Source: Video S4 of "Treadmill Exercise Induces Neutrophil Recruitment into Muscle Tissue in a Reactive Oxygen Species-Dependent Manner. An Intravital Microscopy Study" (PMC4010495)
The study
The authors run mice on a treadmill until fatigue, then image the exposed quadriceps muscle of the anaesthetised animals to study how leukocytes interact with small vessels, and whether reactive oxygen species have a role.

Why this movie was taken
It is the confocal recording meant to represent an exercised mouse, imaged 12 hours after the run; Video S3 is the resting control. The caption heading says "control (non-exercised)", but its text says exercised animal, so the heading is probably an error. The mouse is LysM-eGFP: neutrophils are green (bright ones look yellow in these frames). Vessels are red, stained by intravenous PE-coupled anti-PECAM-1 antibody (an endothelial marker). The vessels studied are postcapillary venules. Single panel with black side borders; no clock or scale bar is visible in the frames supplied. The methods describe 20-minute recordings, but the exact span and frame interval of this file are not stated.

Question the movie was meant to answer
Where are the neutrophils relative to the vessels, and how do their positions and number change, if at all, during the recording?

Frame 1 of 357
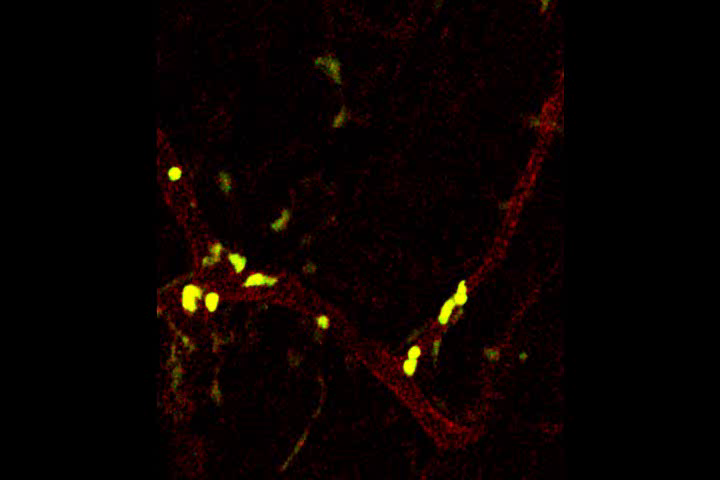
Neutrophils are concentrated along the small vessels of this quadriceps, as expected if the venule walls are capturing them from blood 12 hours after exhaustive running. Anti-PECAM-1, given intravenously, outlines the endothelium of a branching network, presumably postcapillary venules, while the unlabelled muscle fibres fill the dark ground between.

In inflamed venules generally, endothelial selectins slow neutrophils into rolling, chemokines activate their integrins, and the integrins hold them on ICAM-1; some then crawl and cross the wall into the tissue. The movie tests how far along that sequence these cells go, and the wider study asks whether reactive oxygen species help drive it.

About ten strongly LysM-eGFP-positive cells lie over or against vessels, clustered at the left-hand junction and around the mouth of the narrower right-hand branch. Some are round; others are elongated along the wall, which suggests adhesion or crawling, but one frame cannot separate these from rolling, nor show whether a cell is inside the lumen or just outside it. Dimmer, irregular cells lie between vessels. They may be resident macrophages or monocytes, which also express LysM, or neutrophils out of focus or already emigrated, so they are not yet evidence of extravasation.

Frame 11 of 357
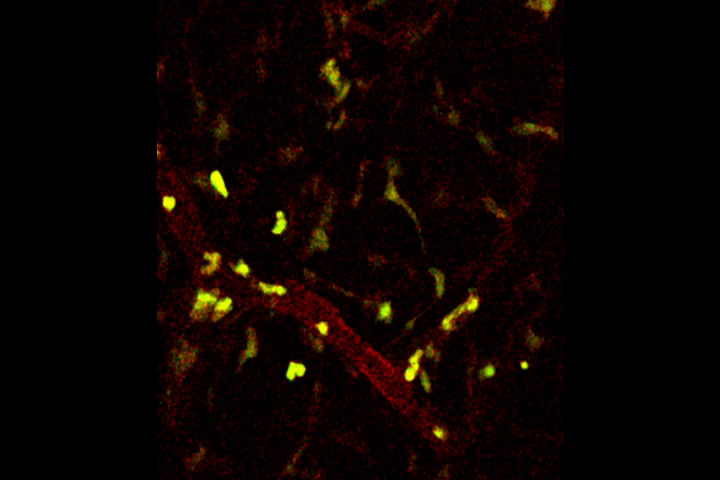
Most neutrophils at the venule junction and the mouth of the right-hand branch are held firmly. They keep nearly the same places while some change outline, as expected of integrin-anchored cells, although those against the wall could also lie just outside it. Others are more weakly held: a round cell appears at the junction and is then gone, and round cells in the left-hand vessel change position and number, suggesting rolling or brief capture. Another now sits at the far end of the main venule.

The sudden abundance of cells between vessels is not a burst of emigration. They appear together as the right-hand branch fades, which indicates a shift in focal depth. Two dim cells noted earlier beside the left-hand vessel are now bright and compact, so they were probably out-of-focus neutrophils. They look extravascular, but faint capillaries could still contain them. The dim, long-processed cell is more likely a resident macrophage or dendritic cell.

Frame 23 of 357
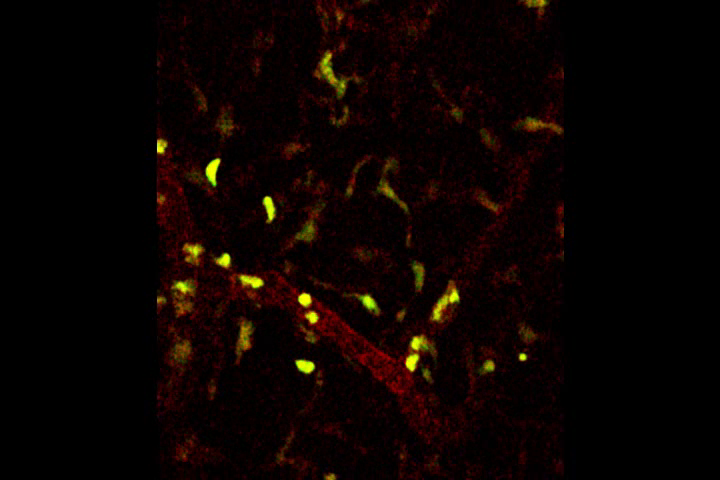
A neutrophil rolls through the main venule toward the left-hand junction. The round cell I described as sitting at the far end was in transit: it creeps to the right-hand branch mouth, covers most of the remaining venule quickly, then slows beside the adherent cell midway along. Identity across the largest jumps is inferred from successive positions. If the file spans about 20 minutes, this is too fast for crawling and suggests flow toward the junction. The pauses probably reflect uneven turnover of selectin bonds or contact with adherent cells; permanent arrest is not shown.

That adherent cell and the elongated wall cell beside the junction barely move once tissue drift is discounted, consistent with integrin anchorage. One of the bright pair at the left-hand junction is lost, through release or defocus. The compact, apparently extravascular neutrophils change shape, and the one below the venule shifts slightly alongside it, suggesting amoeboid motility. No cell is seen crossing the wall.

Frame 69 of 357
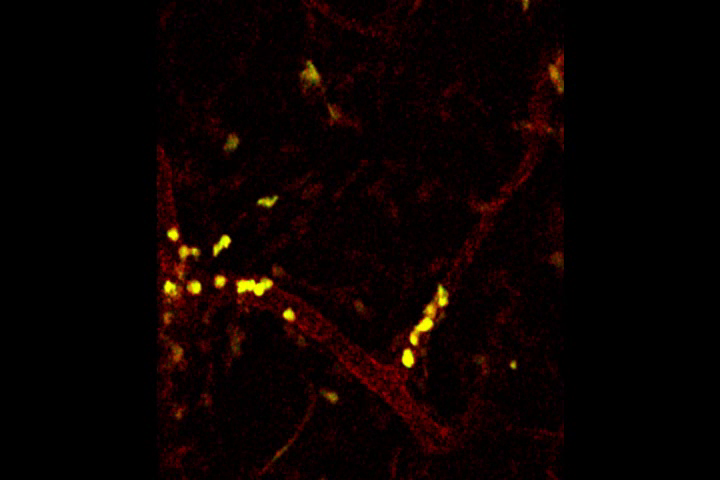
Neutrophils now reach this venule in a stream, a few stop, and one draws off the wall into the tissue. At the corner between the left-hand vessel and the main venule, a bright cell that had lain against the wall pushes a process outward, stays joined to the wall by a tail until about frame 47, then moves away until a dark gap wider than a cell separates it from the endothelial label. This looks like the end of an emigration, although whether the cell began in the lumen or just outside the endothelium is unresolved.

The roller that had slowed beside the midway cell stays there until about frame 47, roughly 80 seconds if the file spans 20 minutes. That is longer than the 30 seconds commonly scored as adhesion (PMC7891665) and fits temporary integrin-mediated arrest. It then slides to the elongated wall cell beside the junction, which gains other neighbours and becomes a short chain. A burst of round cells lines up at the right-hand branch mouth, and that stretch then clears as they roll toward the junction. The midway cell itself now lies closer to the junction, so it has slipped along the wall or been replaced.

Other extravascular neutrophils elongate, turn and shift gradually, consistent with interstitial crawling. Part of their dimming is a sudden fall in GFP signal across the whole field, not movement.

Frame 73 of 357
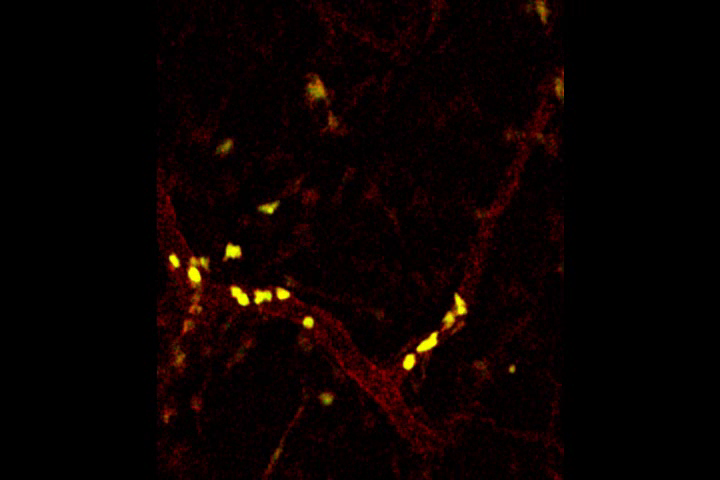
Some neutrophils remain anchored while others rearrange or leave around them, so the left-hand junction behaves as a site of turnover. The midway cell and the remaining wall-chain cells move together with the vessel, which is tissue shift rather than slipping. The chain loosens, and the round cell next to it toward the junction gains a partner, possibly a chain member that slid downstream.

At the junction, one bright cell ends up close against the fainter adherent pair, while a neighbour leaves its place. Round cells in the left-hand vessel change position abruptly, consistent with rolling, but their identities and direction are uncertain. The main venule between the midway cell and the branch mouth stays clear, suggesting that arrivals come in bursts.

In the right-hand branch, the row tightens as two cells come into contact or overlap.

Apparently extravascular neutrophils reshape: the one above the junction goes from elongated to blocky, with little net travel. This fits amoeboid probing; no wall crossing is visible.

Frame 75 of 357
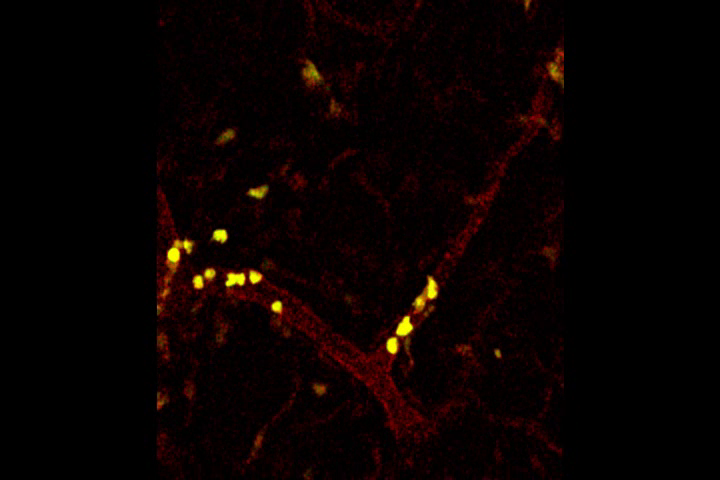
One neutrophil breaks contact with its partner beside the left-hand junction and ends up nearer the junction. The touching pair separates by more than tissue shift explains. This looks like weak adhesion giving way to a short roll in the inferred flow direction, and supports turnover at this wall. Which partner moved is unclear.

The other neutrophils stay put. The midway cell, the double cell and its neighbour in the chain, and the row in the right-hand branch all travel with their vessel wall, consistent with firm adhesion. The muscle seems to have moved during the scan, displacing neighbouring levels by different amounts, so the venule's straightening and the compaction of the branch cells are probably distortion; the row's tightening in my last note may have been too. The outermost bright cell at the left-hand vessel probably left the field, not the endothelium.

Above the junction, the blocky extravascular cell rounds up without clear migration. No new arrivals or wall crossings are visible.

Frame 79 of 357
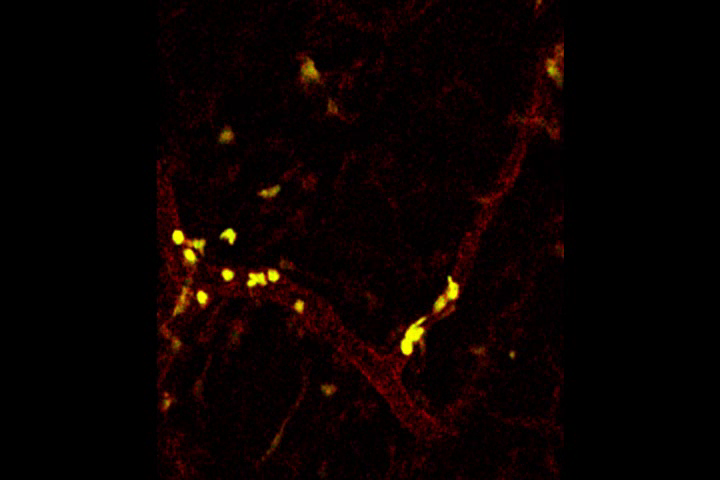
The left-hand junction gains a neutrophil while cells around it stay anchored, so capture or passage there continues as adhesion sites turn over. A bright cell now sits in the left-hand vessel just past the dim adherent pair, and another lies near the opposite wall of the main venule. One is probably the cell that had broken from its partner, which had drawn further toward the junction, as loose selectin bonds and flow would allow; the other is an arrival. Which is which is uncertain. Both occupy wall that was in view and empty before, so tissue shift alone does not explain them.

The former partner, double cell, its neighbour and the midway cell keep their spacing approximately, consistent with integrin anchorage. In the right-hand branch the row also stays; the lower cell's long upstream process may be a stretched tail, but motion during the scan bends the vessel there too.

The extravascular cell above the junction becomes notched, fitting amoeboid reshaping. No wall crossing is visible.

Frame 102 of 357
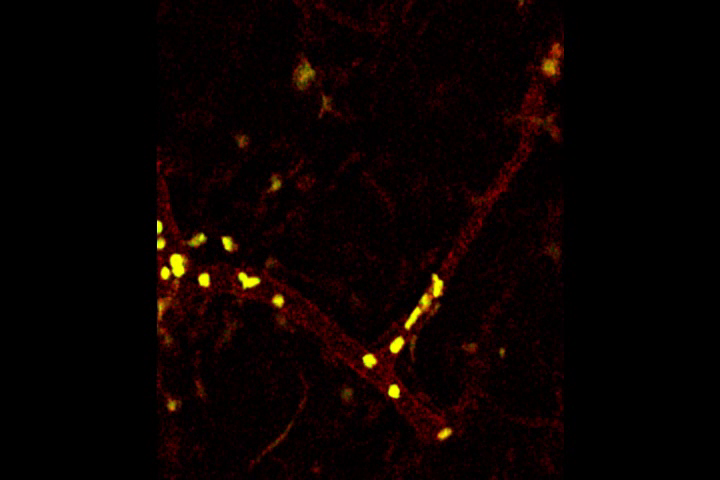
A second wave of neutrophils enters the main venule, and most travel toward the left-hand junction. Two round cells appear at the right-hand branch mouth; soon only one is there and another overlaps the midway cell, which is alone again once a round cell occupies the wall nearer the junction. Such fast, stop-start progress fits selectin-mediated rolling. Two more follow, including one at the venule's far end. The branch keeps its four cells, so it did not supply these arrivals.

The cells beside the junction turn over: the former partner vanishes from its place before the new cell arrives, while the double cell stays and the junction becomes more crowded. In the branch, the lower pair spreads into single file, its elongated member drawing toward the upper pair, possibly by integrin-dependent crawling.

At the junction corner, the outer member of the dim adherent pair pulls away from the wall of the left-hand vessel into the tissue, with a narrow tail still pointing back to it, and comes to lie beside the neutrophil that left this corner earlier. This is probably a second emigration from the same place, but its first step out of the lumen was not seen. Below the venule, an extravascular neutrophil instead moves back toward the wall, so interstitial crawling is not consistently outward.

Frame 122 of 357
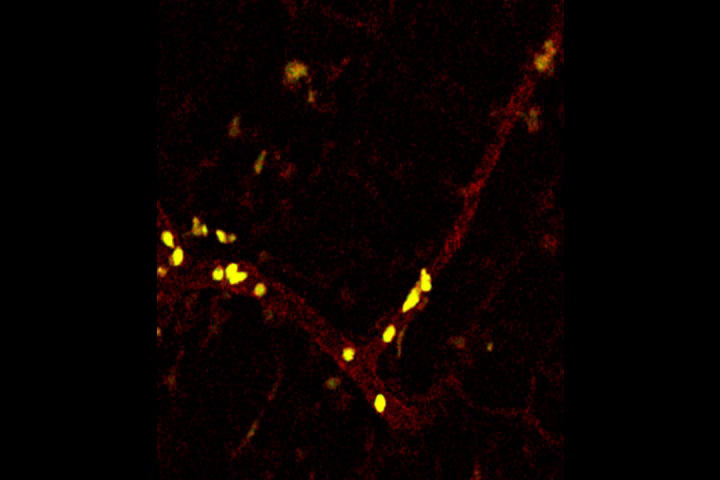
Two neutrophils of the second wave appear to stop while others keep moving, so the venule is now converting some rolling cells into adherent ones. The cell upstream of the right-hand branch mouth holds its place against the branch cells from early in the interval, and the one at the mouth settles soon after. If the file spans 20 minutes, both stay put for about 45 seconds or more, fitting integrin-mediated arrest, which I had called unproven for newcomers; the trigger is not visible.

Further round cells pass these two within a few frames, with flow apparently still open, and travel past the midway cell. Two neutrophils then appear against the double cell, probably these same arrivals. The crowd at the left-hand junction thins to two bright cells, through departure or loss from the field.

In the branch, the elongated cell closes up with the upper pair, consistent with crawling. Extravascular neutrophils above the junction become two-lobed but stay nearby; no wall crossing is visible.

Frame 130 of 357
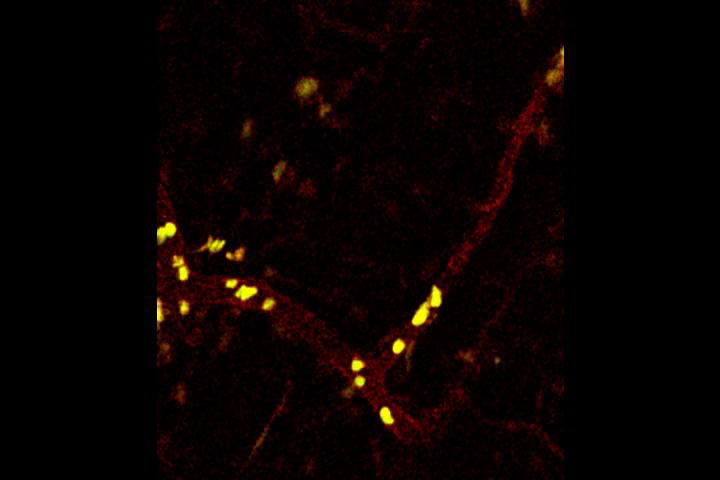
The venule keeps its firmly adherent neutrophils while weakly held ones let go and a new one arrives. The two cells I judged newly arrested, at the right-hand branch mouth and upstream of it, keep their spacing as the muscle shifts, which supports integrin-mediated arrest. The midway cell and the branch cells also hold.

Beside the double cell, the outer round neighbour draws away toward the left-hand junction and is gone soon after, while another stays near the double cell. This fits brief capture followed by rolling. A neutrophil then settles along the junction's lower wall, possibly the released cell. Others at the vessel's outer edge may simply have been brought into view by tissue shift.

A round neutrophil appears late between the two arrested cells, so arrivals continue past the upstream one. It lies next to the dim extravascular cell, but its sudden appearance suggests delivery by flow rather than wall crossing, and its arrest is untested.

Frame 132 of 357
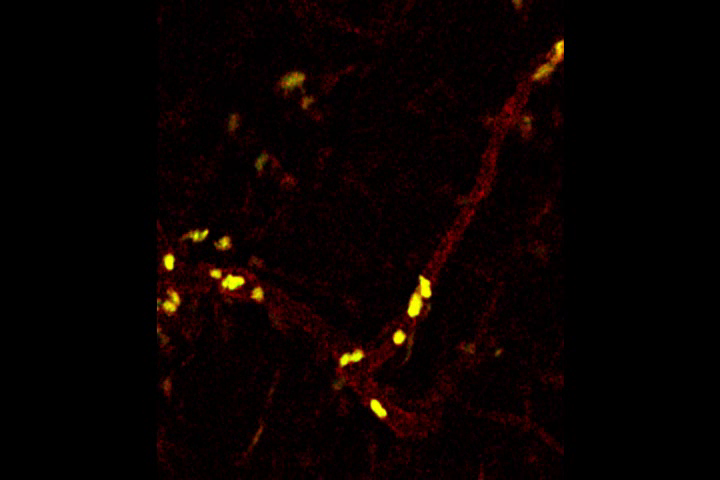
The neutrophil that appeared late at the right-hand branch mouth is only weakly held: it rolls past the arrested cell there instead of joining it. It lay between the two arrested cells, but now touches the mouth cell on the side toward the left-hand junction, ahead of it in the inferred flow direction. The mouth cell moves with the tissue at its level, so the newcomer most likely did the travelling, though an exchange of identities cannot be excluded. Its passage strengthens the case for delivery by flow, and the contact may be brief braking or tethering.

The upstream arrested cell, the double cell with its neighbours, and the branch cells stay with their walls, as integrin anchorage predicts; scan distortion probably explains the bent venule and altered branch spacing.

At the left-hand junction, one cell of the small pair is no longer distinguishable, while the lower-wall cell gains a neighbour. This fits local turnover, but the movement of the field edge hides other cells' fates. No wall crossing is visible.

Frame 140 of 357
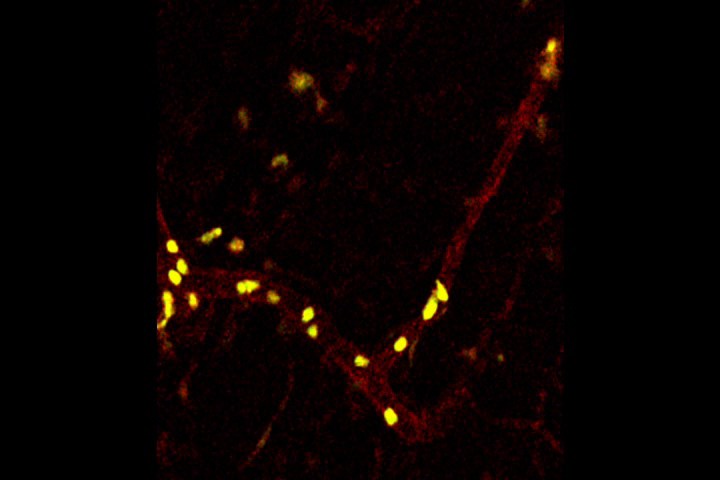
Neutrophils keep rolling along the main venule toward the left-hand junction, braking briefly beside cells that are already arrested. The newcomer touching the right-hand branch-mouth cell lingers, then detaches and moves on. A second round cell enters at the far end, passes the upstream arrested cell, pauses at the same mouth cell, then covers the next stretch faster and catches up with the first. The pair now lies midway across the lumen from each other. The mouth and upstream cells stay put, which supports my reading that the traveller, not the mouth cell, moved last time. Repeated pausing there suggests tethering or narrowed flow, with too little integrin engagement for arrest.

The smaller neighbour of the double cell edges away and then leaves its place; a cell next seen at the junction is probably the same one, released and rolling. The junction looks more crowded, partly because tissue shift exposes more vessel.

The branch cells hold. Extravascular neutrophils mainly reshape in place, and no wall crossing is visible.

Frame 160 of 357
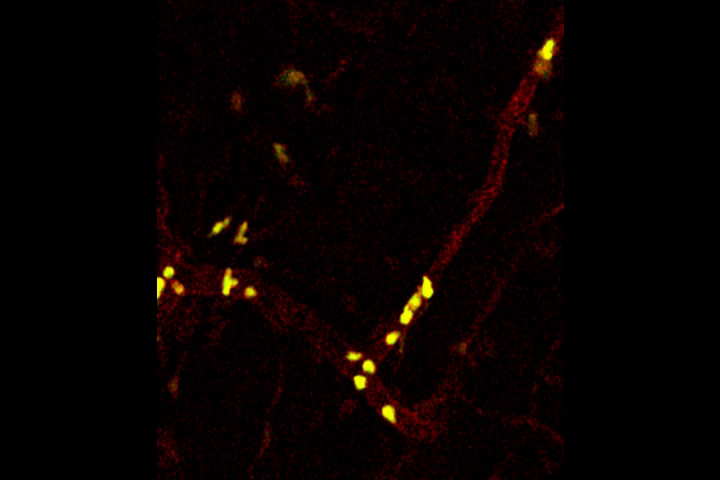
A third group of neutrophils reaches the right-hand branch mouth after the previous pair has rolled through, so delivery still comes in bursts. That pair catches up with the double cell and its dimmer neighbour, passes both, and then can no longer be told apart at the left-hand junction; none adds to the adherent cells along this wall. Once the venule has cleared, a round cell appears beside the upstream arrested cell, most likely then moves to the mouth, and is joined by another. The mouth and upstream cells hold, again consistent with integrin anchorage; whether the newcomers arrest is untested.

In the branch, the lower member of the upper cluster slips toward the mouth and stays there, opening the cluster into single file. Its quick step suggests partial release more than crawling. The double cell spreads across the vessel.

Above the junction, the extravascular neutrophils elongate and bend, shifting slightly along the venule, consistent with amoeboid crawling despite scan distortion. The junction's apparent thinning is partly loss past the field edge. No wall crossing is visible.

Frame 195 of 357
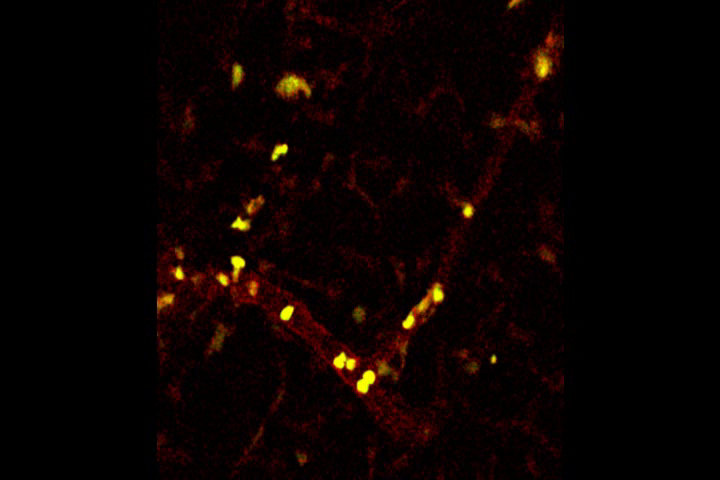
A neutrophil now crosses the venule wall, while arrest elsewhere proves reversible. The double cell stretches across the vessel until one end reaches the upper wall. A round head then swells beyond the labelled endothelium, joined by a narrow neck to a body that shrinks inside. The share lying over the labelled vessel falls from about three-fifths at frame 187 to a quarter at frame 195, in about half a minute if the file spans 20 minutes. This hourglass shape strongly suggests diapedesis; in inflamed cremaster venules, passage through an endothelial junction takes a few minutes (PMC6303217). One optical section cannot show the junction itself or wholly exclude overlap in depth.

Of the third group, one round cell moves to the downstream side of the long-held mouth cell, stops against it and stays for about 110 seconds, so the two form a pair at the branch mouth. Another rests just upstream of them for nearly as long, then leaves. The upstream cell I called firmly arrested also lets go late, while its neighbours stay in focus; one of the two cells now touching at the mouth, or the one farther downstream, is probably it.

The right-hand branch drops from four distinguishable cells to three, through release or overlap, and a round cell appears higher up it, its arrest untested. The many brighter cells between vessels reflect a focal shift, not a burst of emigration.

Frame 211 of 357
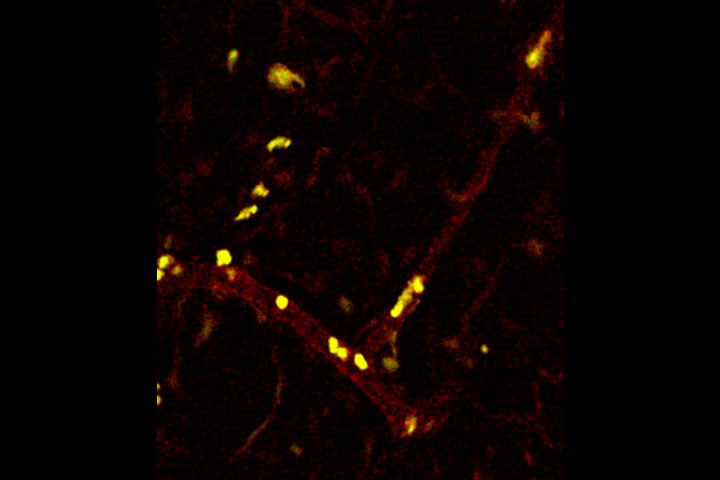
The double cell completes its passage out of the venule, and the right-hand branch now delivers a neutrophil too. The tail left inside the vessel withdraws, and by about frame 201 a compact body sits against the outer face of the upper wall, roughly a minute after its head first emerged if the file spans 20 minutes. Its dim neighbour stays inside. Tail retraction last is what a crossing cell would show, although the rear passes close to other cells.

In the branch, the round cell whose arrest I had left open moves stepwise toward the main venule and is gone as two extra cells reach the mouth. One may be that cell, though it could have merged with the branch file. Such inward rolling fits a tributary draining into the venule.

Delivery still exceeds stable capture. One cell rolls past the mouth pair and reaches the junction region. The two newcomers follow past the same pair, and one then slows short of the junction. The mouth pair and one cell just upstream of it hold through the interval, strengthening the case for integrin-mediated arrest. Another neutrophil appears at the venule's far end and lingers, its position relative to the wall unclear. Extravascular neutrophils above the junction elongate and bend, consistent with amoeboid motility.

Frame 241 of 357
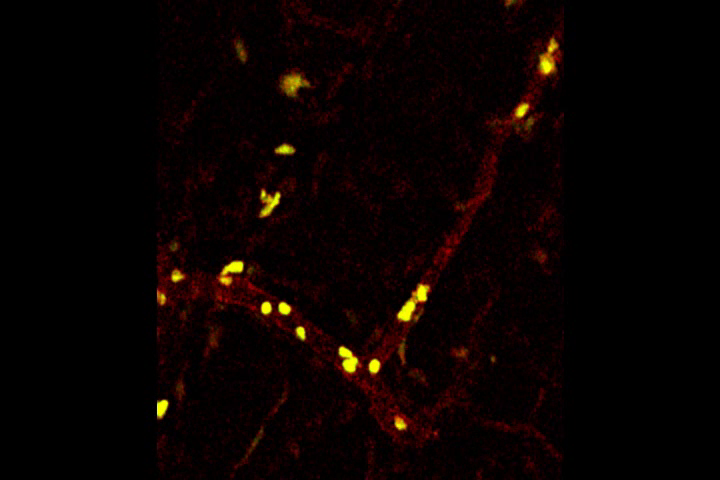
The venule is now holding more neutrophils, with adherent ones accumulating while others still roll by. The cell that slowed short of the left-hand junction stays put throughout, about 100 seconds if the file spans 20 minutes, so it has probably arrested through integrins. An arrival at the right-hand branch mouth stops against the pair there early on and remains, making a tight cluster of probably three. A further burst brings a round cell to the mouth; two extra cells then appear downstream in quick succession, probably that cell and one released from beside the cluster.

The double cell, now outside the label, stays close to the outer face of the upper wall and lengthens along it toward the branch mouth, trailing a tail near its dim neighbour. It no longer feels the bloodstream, so its direction says nothing about flow. In inflamed cremaster venules, neutrophils crawl along pericytes beneath the endothelium before they leave the wall (PMC6303217); that would fit this delay, but pericytes are not labelled here.

Above the junction, two extravascular neutrophils converge into a lasting Y shape, through contact or overlap. In the branch, the file shortens, and another cell appears much higher up, perhaps a new delivery.

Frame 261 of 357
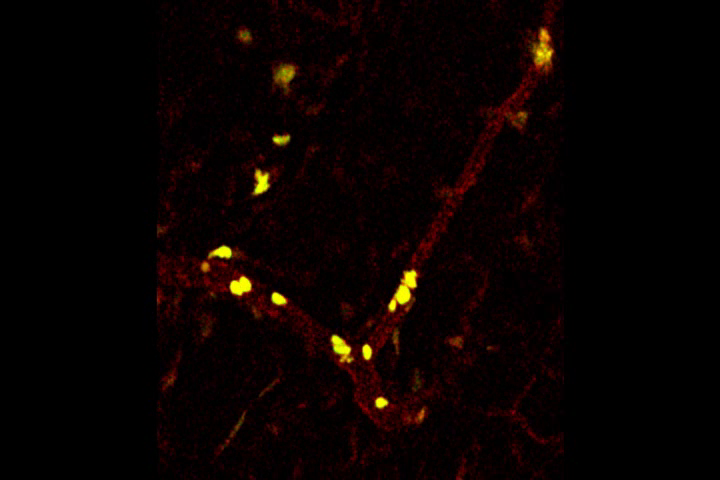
The venule keeps its adherent neutrophils while fresh bursts roll past, so delivery continues with little new arrest. One round cell enters from the far end, reaches the right-hand branch mouth and appears beyond the cluster there soon afterwards; others follow. Near the cell that had slowed short of the left-hand junction, rollers briefly sit alongside and then move on, ending as a touching pair downstream. That cell, the mouth cluster and the far-end cell hold for about 65 seconds if the file spans 20 minutes, consistent with integrin anchorage. The cell just upstream of the cluster lengthens as arrivals come through, then is compact again, suggesting temporary contact with a passing cell.

High in the branch, a cell disappears as the file below lengthens, so it probably rolled down and joined it. A small cell or protrusion then emerges toward the main venule.

The double cell creeps slightly farther from its dim neighbour along the outer face of the upper wall, as expected of active crawling after emigration. The extravascular Y contracts and branches again; it covers about as much area as its two neutrophils did before they met, so both are probably still there in contact.

